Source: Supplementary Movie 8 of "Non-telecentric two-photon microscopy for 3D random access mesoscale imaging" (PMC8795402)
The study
The authors modify a standard two-photon microscope with a diverging laser beam to enlarge its field of view, and try it on zebrafish, mouse and fruit fly nervous tissue.

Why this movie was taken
It tests the widest configuration (nTC2, 3.5 mm field) on an acute 300 µm transverse brain slice from a Thy1-GCaMP6f mouse, containing cortex and hippocampus (HC). GCaMP6f is a calcium indicator in neurons, brighter when calcium rises; the display is greyscale. The slice is bathed in an epileptogenic solution (high potassium, no magnesium) at 37 °C. After a title card there are two parts: first, a zoomed-in overview at 1,024 x 1,024 pixels, about 2 s per frame; second, two separate smaller regions about 1 mm apart, one in cortex and one in hippocampus, scanned nearly simultaneously and shown side by side (128 x 256 pixels each, 3.91 Hz). Which side is which is not labelled in the frames seen. The recordings are looped three times. Playback speed and scale bar are not given. The objective can shadow the image edges.

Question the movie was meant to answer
How does calcium signal behave over time in cortex and hippocampus in this solution, and can it be followed in both regions together?

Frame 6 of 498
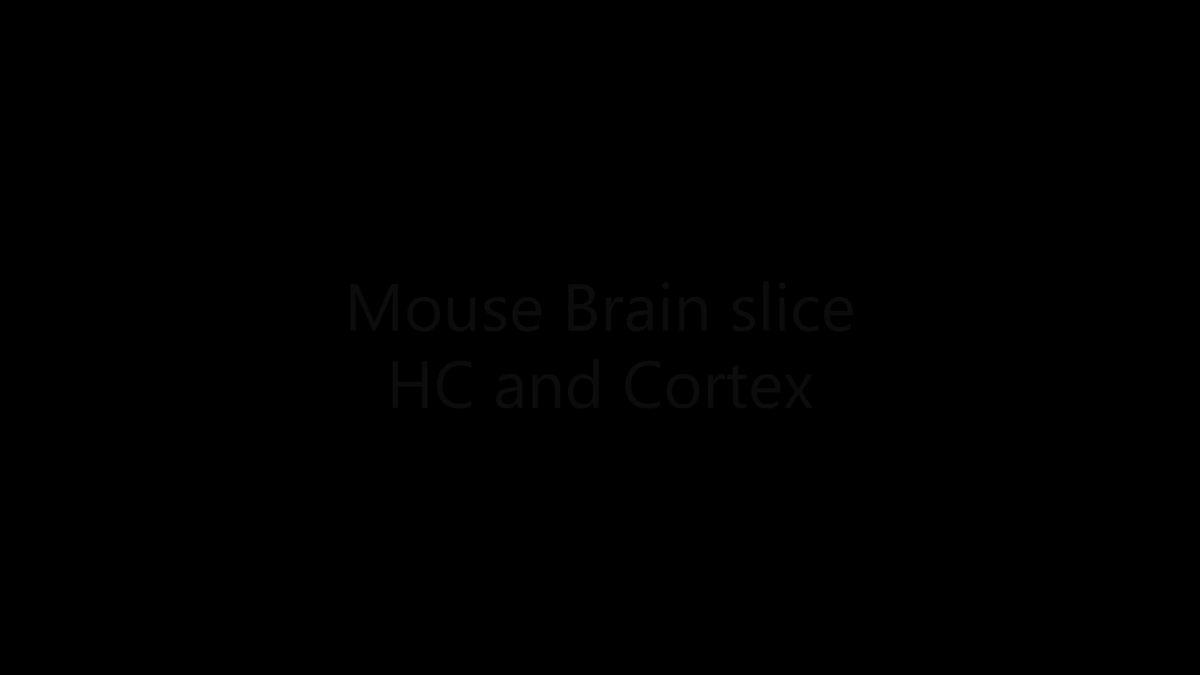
The system is a living 300 µm slice of mouse brain that keeps cortex and hippocampus (HC), two circuits built on recurrent excitation between glutamatergic pyramidal neurons and restrained by GABAergic interneurons. In Thy1 lines, GCaMP6f is expressed mainly in pyramidal neurons, so interneurons and glia probably act here largely unseen. When a neuron fires, voltage-gated channels and NMDA receptors admit calcium, GCaMP6f binds it and brightens, then dims over hundreds of milliseconds as pumps and exchangers clear the calcium.

The bath tips this balance toward excitation. High potassium depolarises neurons and weakens the potassium gradient that repolarises them; removing magnesium lifts the block of NMDA receptors and reduces the screening of membrane charge, so cells fire more easily. In other slice work, such solutions produce synchronous, seizure-like discharges, often with sustained calcium rises. The experiment asks whether each region does this, and whether their signals rise together, in sequence or independently. Cutting severs many long-range axons, so coupling between them cannot be assumed, and even coincident rises could reflect the shared bath.

This frame is only the title card naming both regions; no tissue is visible, so the neurons' present calcium state is unknown.

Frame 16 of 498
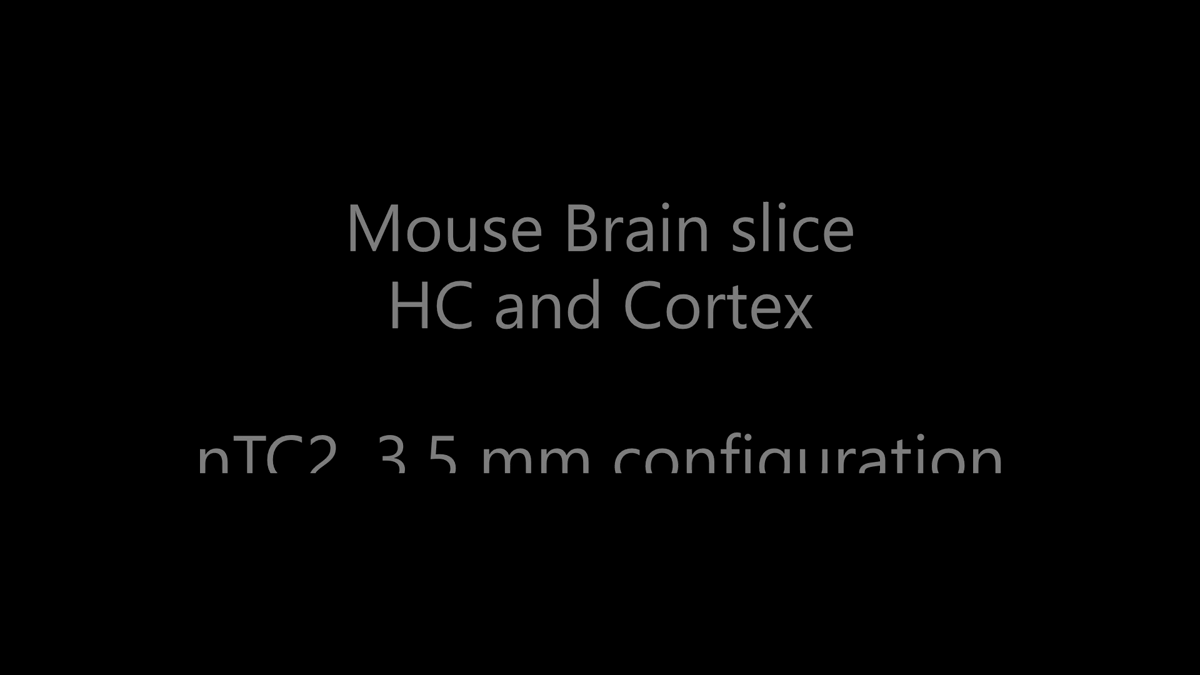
The slice is still unseen, so nothing can be said yet about calcium in either region; the brightening here belongs to the title text, which now adds the 3.5 mm nTC2 configuration.

That field width matters for the biology, because it can hold the cortex and the hippocampus beneath it in one view, with the white matter that separates them. Neurons in the two regions can then be compared under the same bath at the same time. Speed will limit what the comparison can show. At about 2 s per frame, the overview could catch sustained calcium rises or slowly spreading waves, but a brief GCaMP6f transient could rise and fade between frames. The paired regions, sampled about every 0.26 s, should resolve individual population bursts, though not single spikes or the millisecond delays of synaptic transmission from one region to the other.

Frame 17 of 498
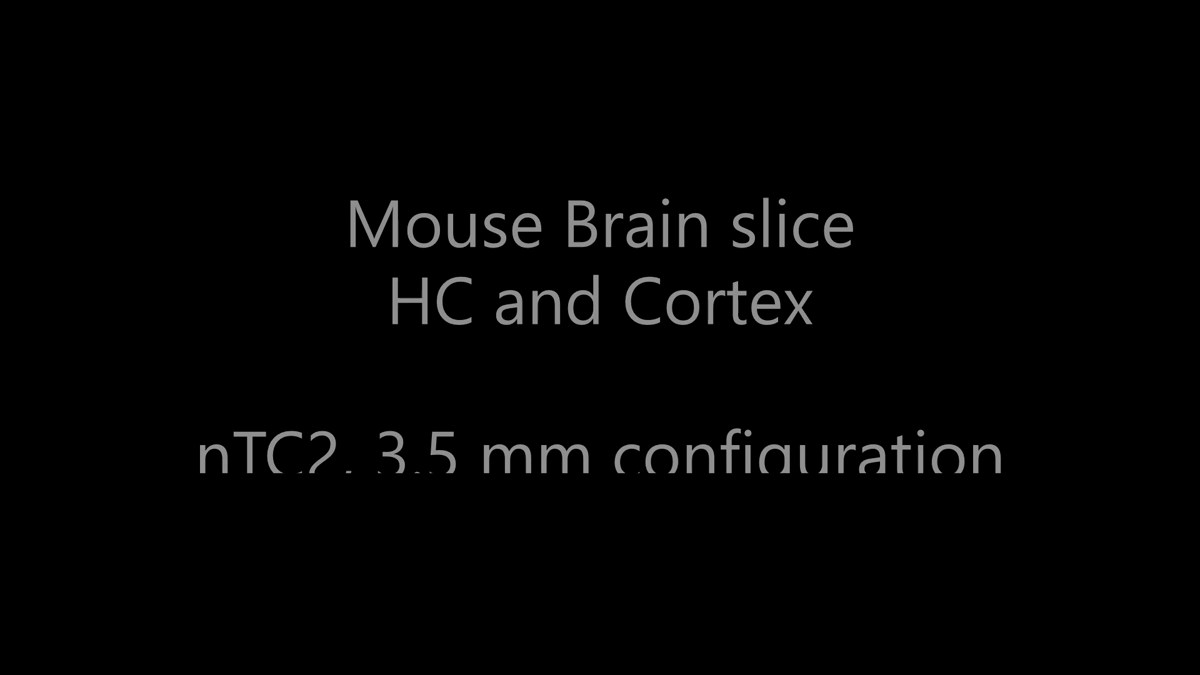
Neither cortex nor hippocampus is in view yet. Only the title has brightened slightly, so this interval gives no evidence about the neurons' calcium, whether active or silent.

When the tissue does appear, a brighter region should not be taken as the more active one. Resting GCaMP6f signal depends on how much indicator each pyramidal neuron makes and how densely the cells are packed, as well as on its calcium, and in Thy1 lines expression varies between regions and layers. Activity will have to be read from how each region's signal changes over time.

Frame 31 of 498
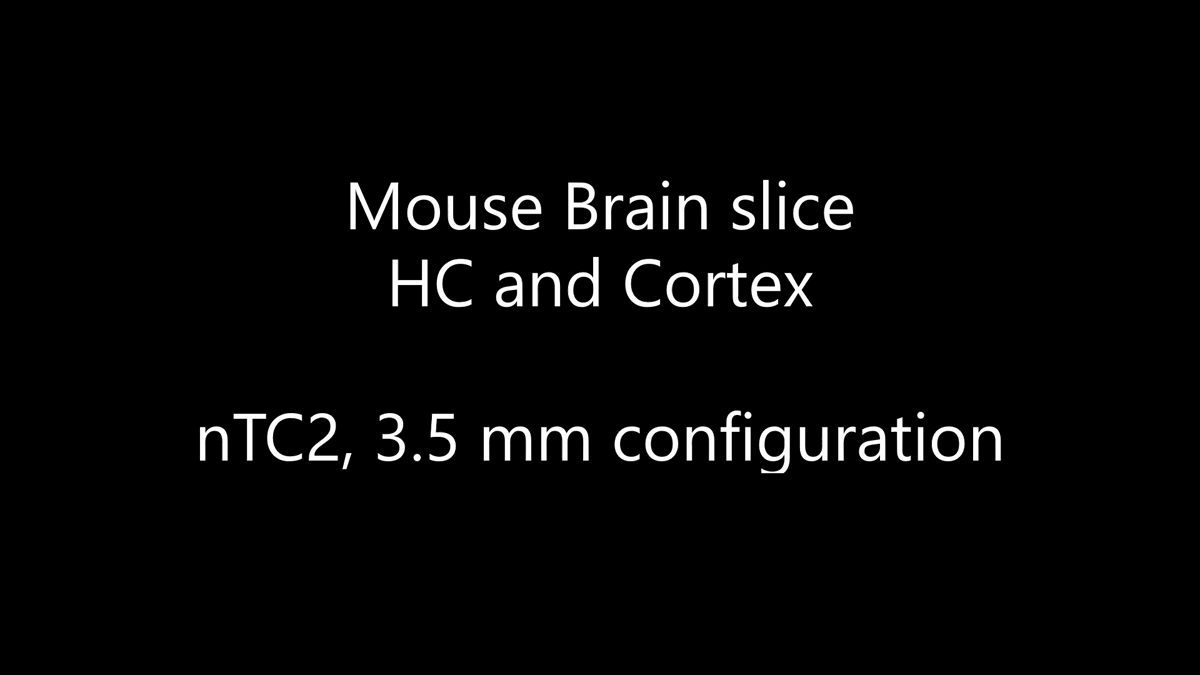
Cortex and hippocampus remain out of view, because only the title has finished appearing, so the neurons' calcium state is still unknown.

Once tissue appears, the speed of any spreading calcium rise could help identify its cause. In other slice work, synaptically driven epileptiform discharges often cross cortex at tens of millimetres per second or more, so the overview would show neurons across a region brightening within about one frame. Spreading depolarisation, a near-complete loss of membrane gradients that high potassium can also promote, advances at only a few millimetres per minute and would creep across the slice over many frames. Rhythm needs separate care: the recordings are looped three times, so a calcium rise that returns identically with each replay is one event shown again, not evidence that the circuit discharges repeatedly.

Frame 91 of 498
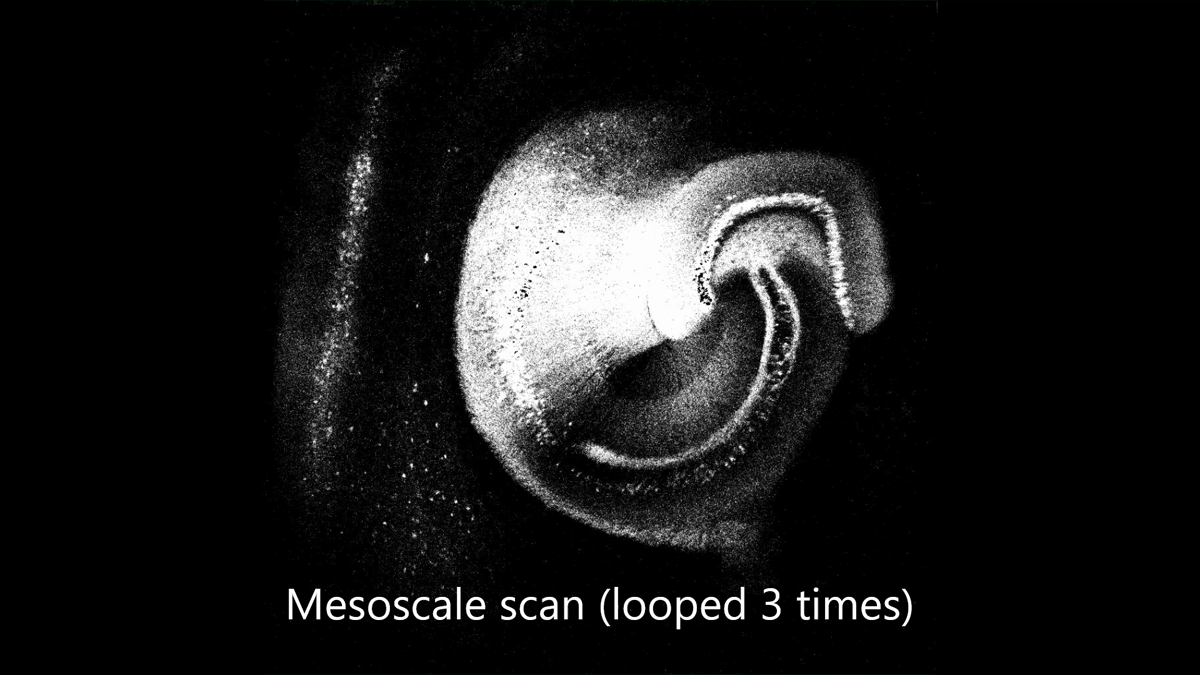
Hippocampal CA1 carries far more GCaMP6f signal than CA3 or cortex, probably because its pyramidal cells hold more indicator rather than because a discharge is under way. The tissue is now in view: saturated signal fills CA1's dendritic layers as well as its cell-body layer, and reaches across the hippocampal fissure to the tip of one dentate blade. It ends abruptly toward CA3, where a thin line, probably granule-cell mossy fibres, runs beside separate pyramidal cell bodies.

In other Thy1-GCaMP6 lines the hippocampus is usually the brightest region and expression varies between lines (PMC4177405), so a standing difference is the simpler reading. A sustained calcium rise or spreading depolarisation could also brighten somata, dendrites and axons together, but one tissue frame shows neither onset nor movement.

Cortex shows a band of labelled cells, but edge shadowing may dim it. Dark spots within the brightest cell layers may be display overflow, so they should not be read as silent neurons.

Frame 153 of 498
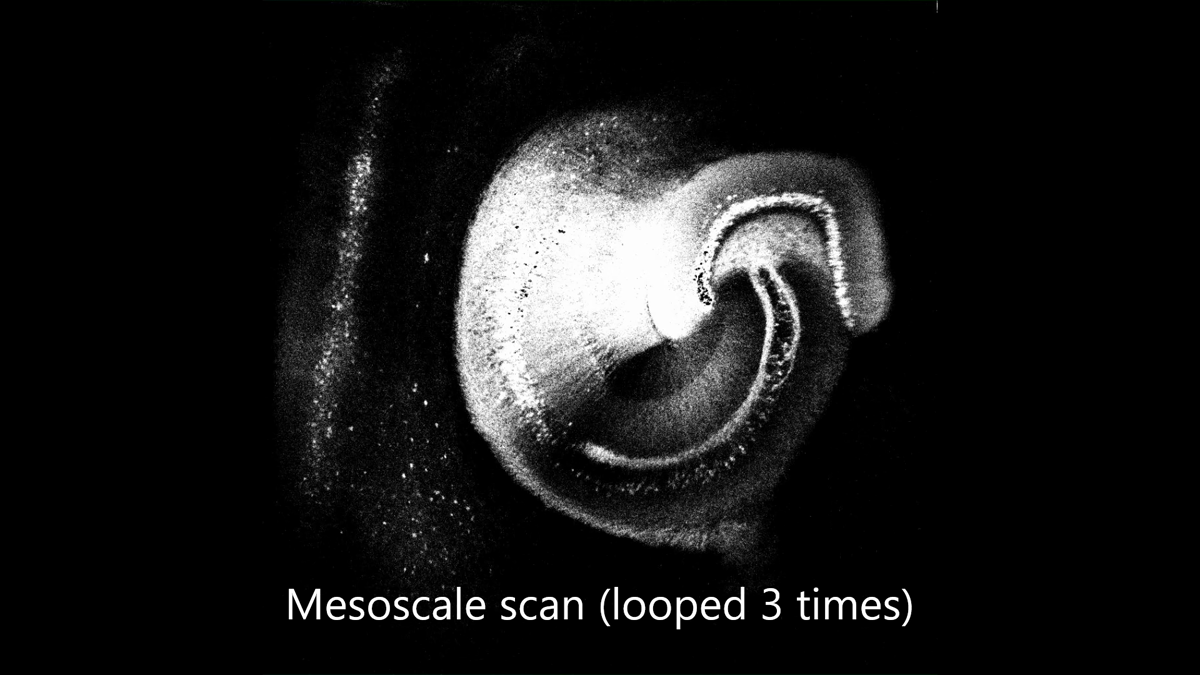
Hippocampus and cortex both produce brief calcium rises here, against a fixed background of unequal labelling. CA3's dendritic layer, the mossy-fibre band and the unsaturated edge of CA1 brighten together three times (peaks near frames 99, 115 and 125), by about 10–13% in CA3. The haze around the deep cortical cells then rises by almost half near 133, CA1's dendrites beside the CA3 border by about 19% near 137, and cortex again near 151, its strongest rise, by about 60%.

Each rise subsides within a few scans, so these are probably epileptiform population bursts. CA3 and CA1 rising together would fit CA3 cells driving CA1 through Schaffer collaterals, but no direction can be read. Neighbouring scans look averaged together, so burst duration cannot be read, and a sub-second burst lights only the part being scanned.

CA1's sharp border stays put, which favours standing expression and argues against advancing spreading depolarisation. Saturation hides any rise in CA1's core.

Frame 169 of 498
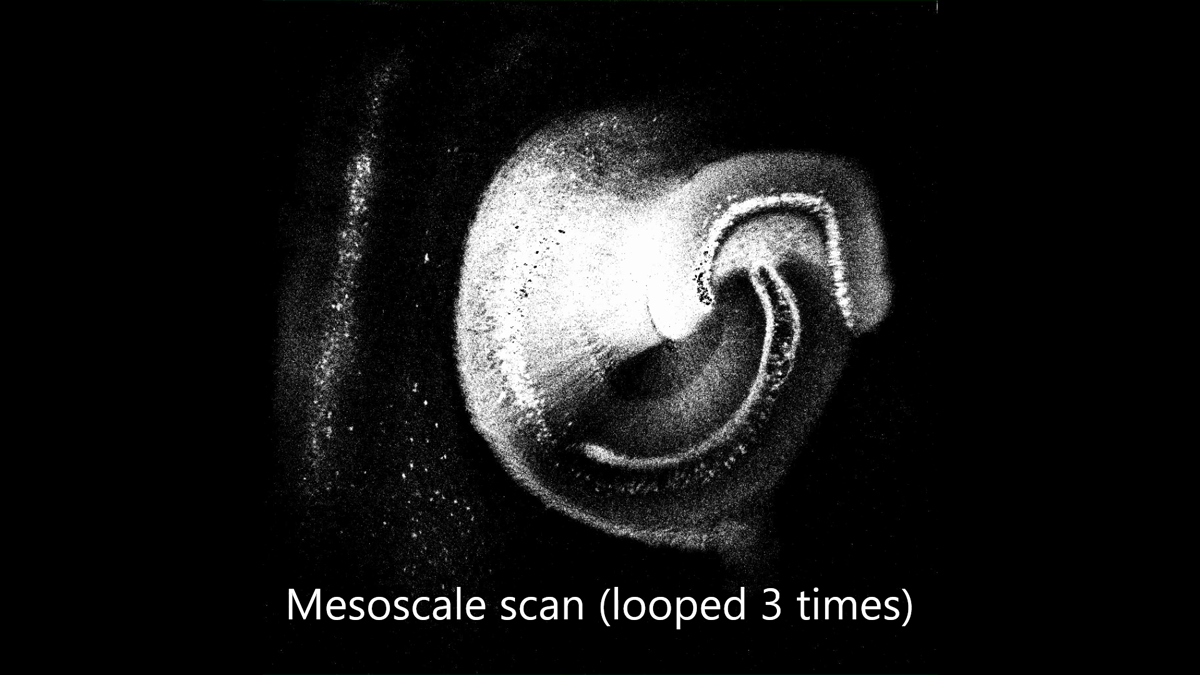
Cortex fires a second burst soon after the last one, then falls quiet. The haze around its deep cells peaks again near frame 157, about 40% above its usual level and three images after the previous peak (roughly 6 s if every 2 s scan is shown), and has thinned by 163. Calcium is being cleared from fine dendrites and axons, while the brightest cell bodies stay as they were. A weaker rise in CA3's dendritic layer follows at about 159, too small and too blurred in time to say whether cortex led it.

The change at the very end is different. CA1's outer layers look less filled in and grain coarsens over the whole image in the last two images, when cortical haze has already gone. That is an effect of averaging running out at the end of the recording, not calcium leaving both regions together.

No front crosses either region, so spreading depolarisation still has no support. CA1's saturated core could hide its own responses.

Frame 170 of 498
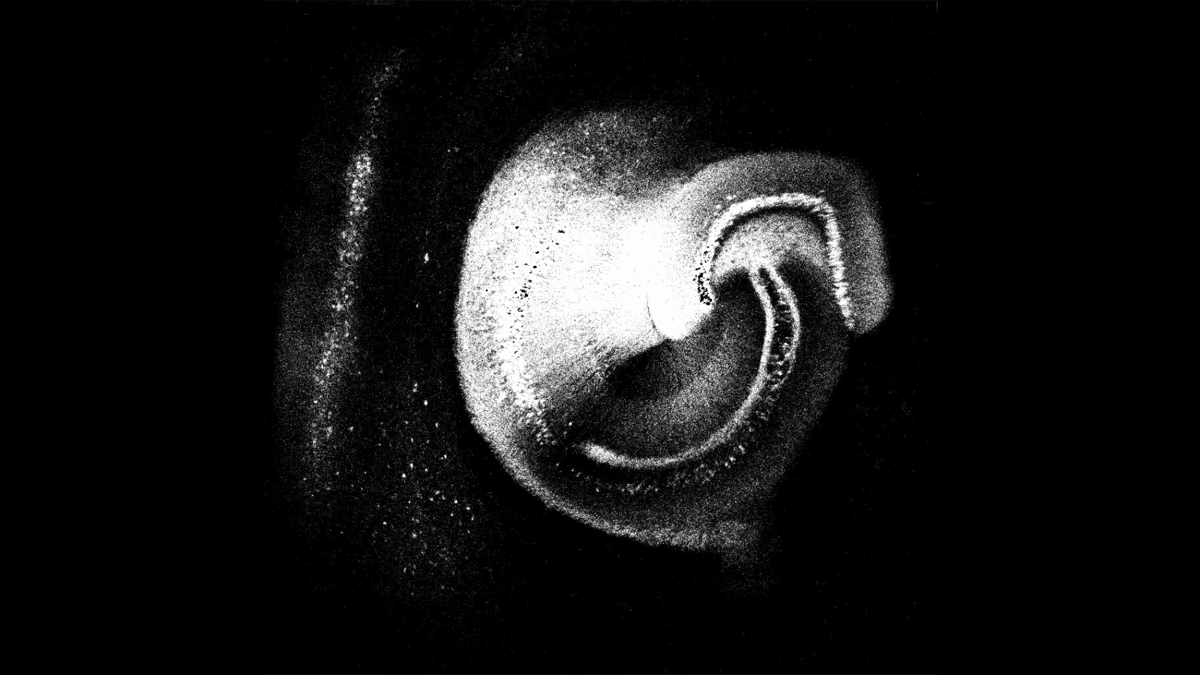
The neurons in cortex and hippocampus show no true calcium change across this step, because the recording restarts here and the first scan of the pass has returned. The same deep cortical cell bodies stay labelled at much the same brightness, and CA1's saturated core, its border toward CA3 and the mossy-fibre band all keep their positions and extent.

The small recovery in CA1's outer dendritic layers comes with coarse grain on both sides of the join, so it is not a calcium rise.

The caption's disappearance uncovers only faint, sparse signal below the labelled cortical cells, with no hidden active population. From here on, any burst that matches one already seen is the same event shown again, and adds nothing to a count or a rhythm.

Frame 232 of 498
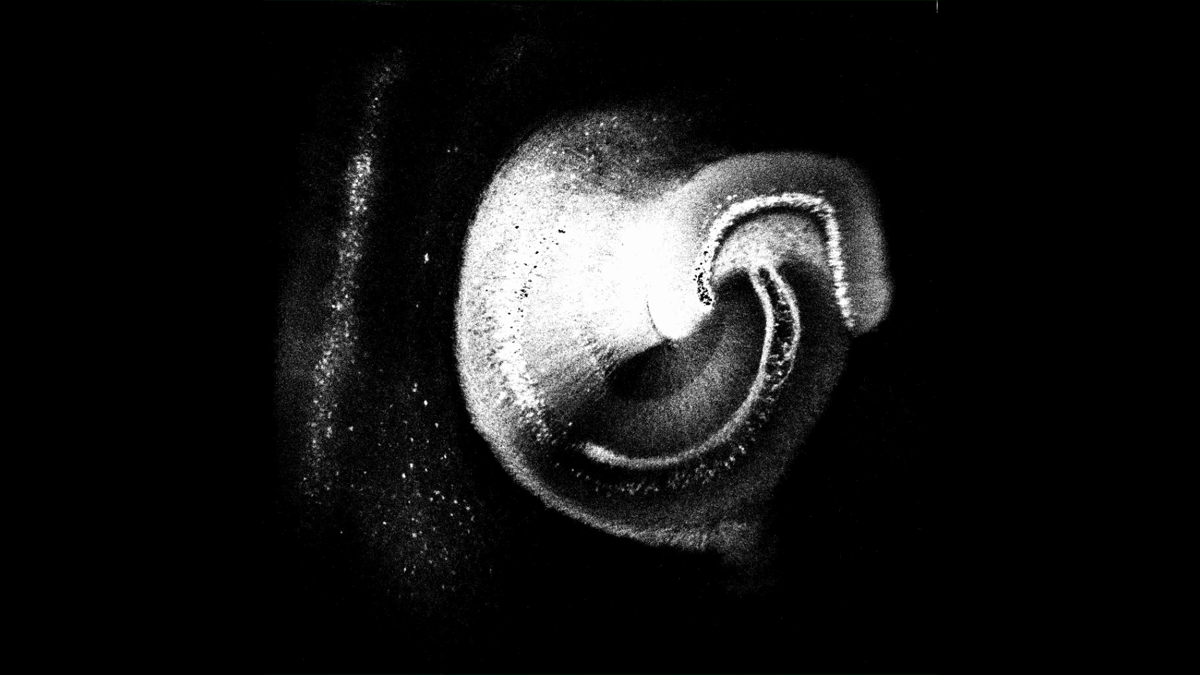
CA3, CA1 and cortex replay the bursts of the first pass. CA3's dendritic layer, the mossy-fibre band and CA1's edge brighten together near frames 178, 194 and 204, deep cortex near 212 and again, most strongly, near 230, and CA1's dendrites beside the CA3 border near 216. Because these match the first pass in place and order, they add no new events.

The replay separates activity from anatomy. The mossy-fibre band is bright all the time but still rises by about 9% with CA3, so granule-cell axons, CA3 dendrites overlapping them, or both take part. It splits around the CA3 cell bodies near the hilus, as supra- and infrapyramidal bundles do, then ends in a swelling before CA1, probably near CA2.

At CA1's border, bright cell bodies and radial strands lie beside dim neighbours and keep that mosaic through every burst, which supports uneven expression. Cortex's main rises come in scans without a clear CA3 rise, but a 2 s scan cannot establish that the regions fire separately.

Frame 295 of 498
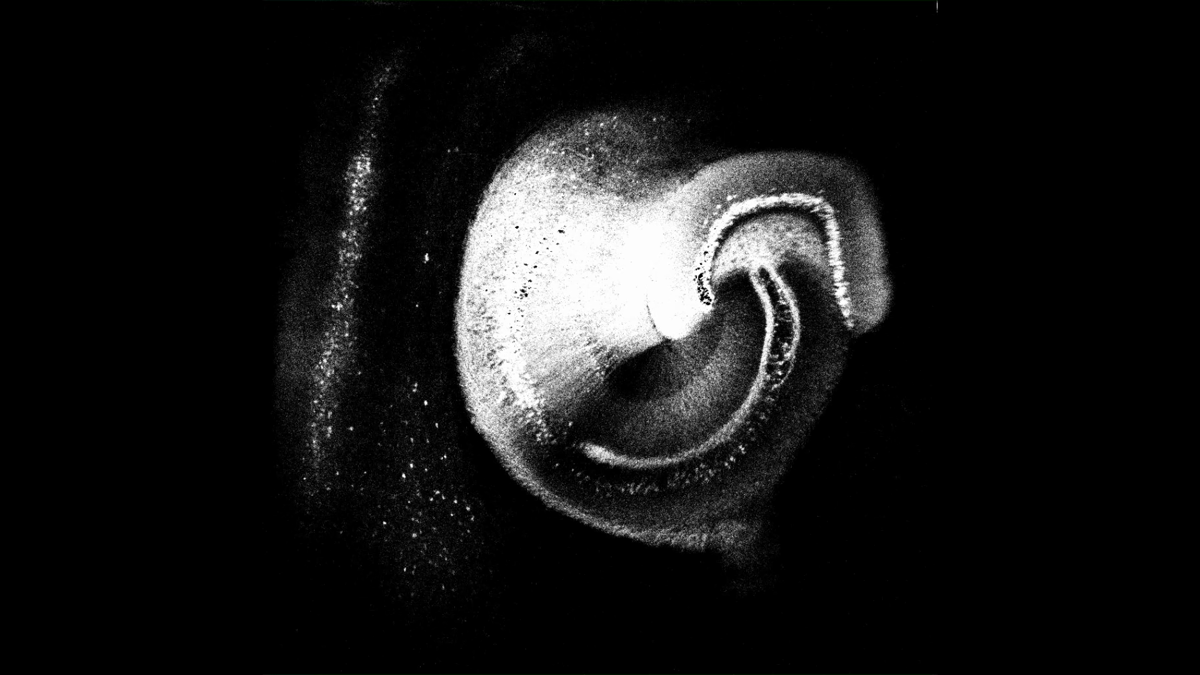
Cortex and hippocampus run through the end of one pass and the start of the third, so every burst here is a repeat. Cortical haze rises again near frame 236, the recording restarts at 249, and CA3 with CA1's edge then brightens near 257, 273 and 283. Deep cortex follows near 291. At the last frame CA1's dendrites beside the CA3 border are at the peak of their rise, about 18% above baseline, while CA3 is not raised.

This CA1 rise looks focal, but saturation next to it hides how far it extends, and the scan may have reached only this part during a short burst. It need not be a separate CA1 focus.

The tissue keeps its shape through all these events. Spreading depolarisation usually makes neurons swell as sodium, chloride and water enter, so fixed layers and quick recovery both argue against it. The steadily bright cortical cells could be strong expressers, or injured cells holding high calcium.

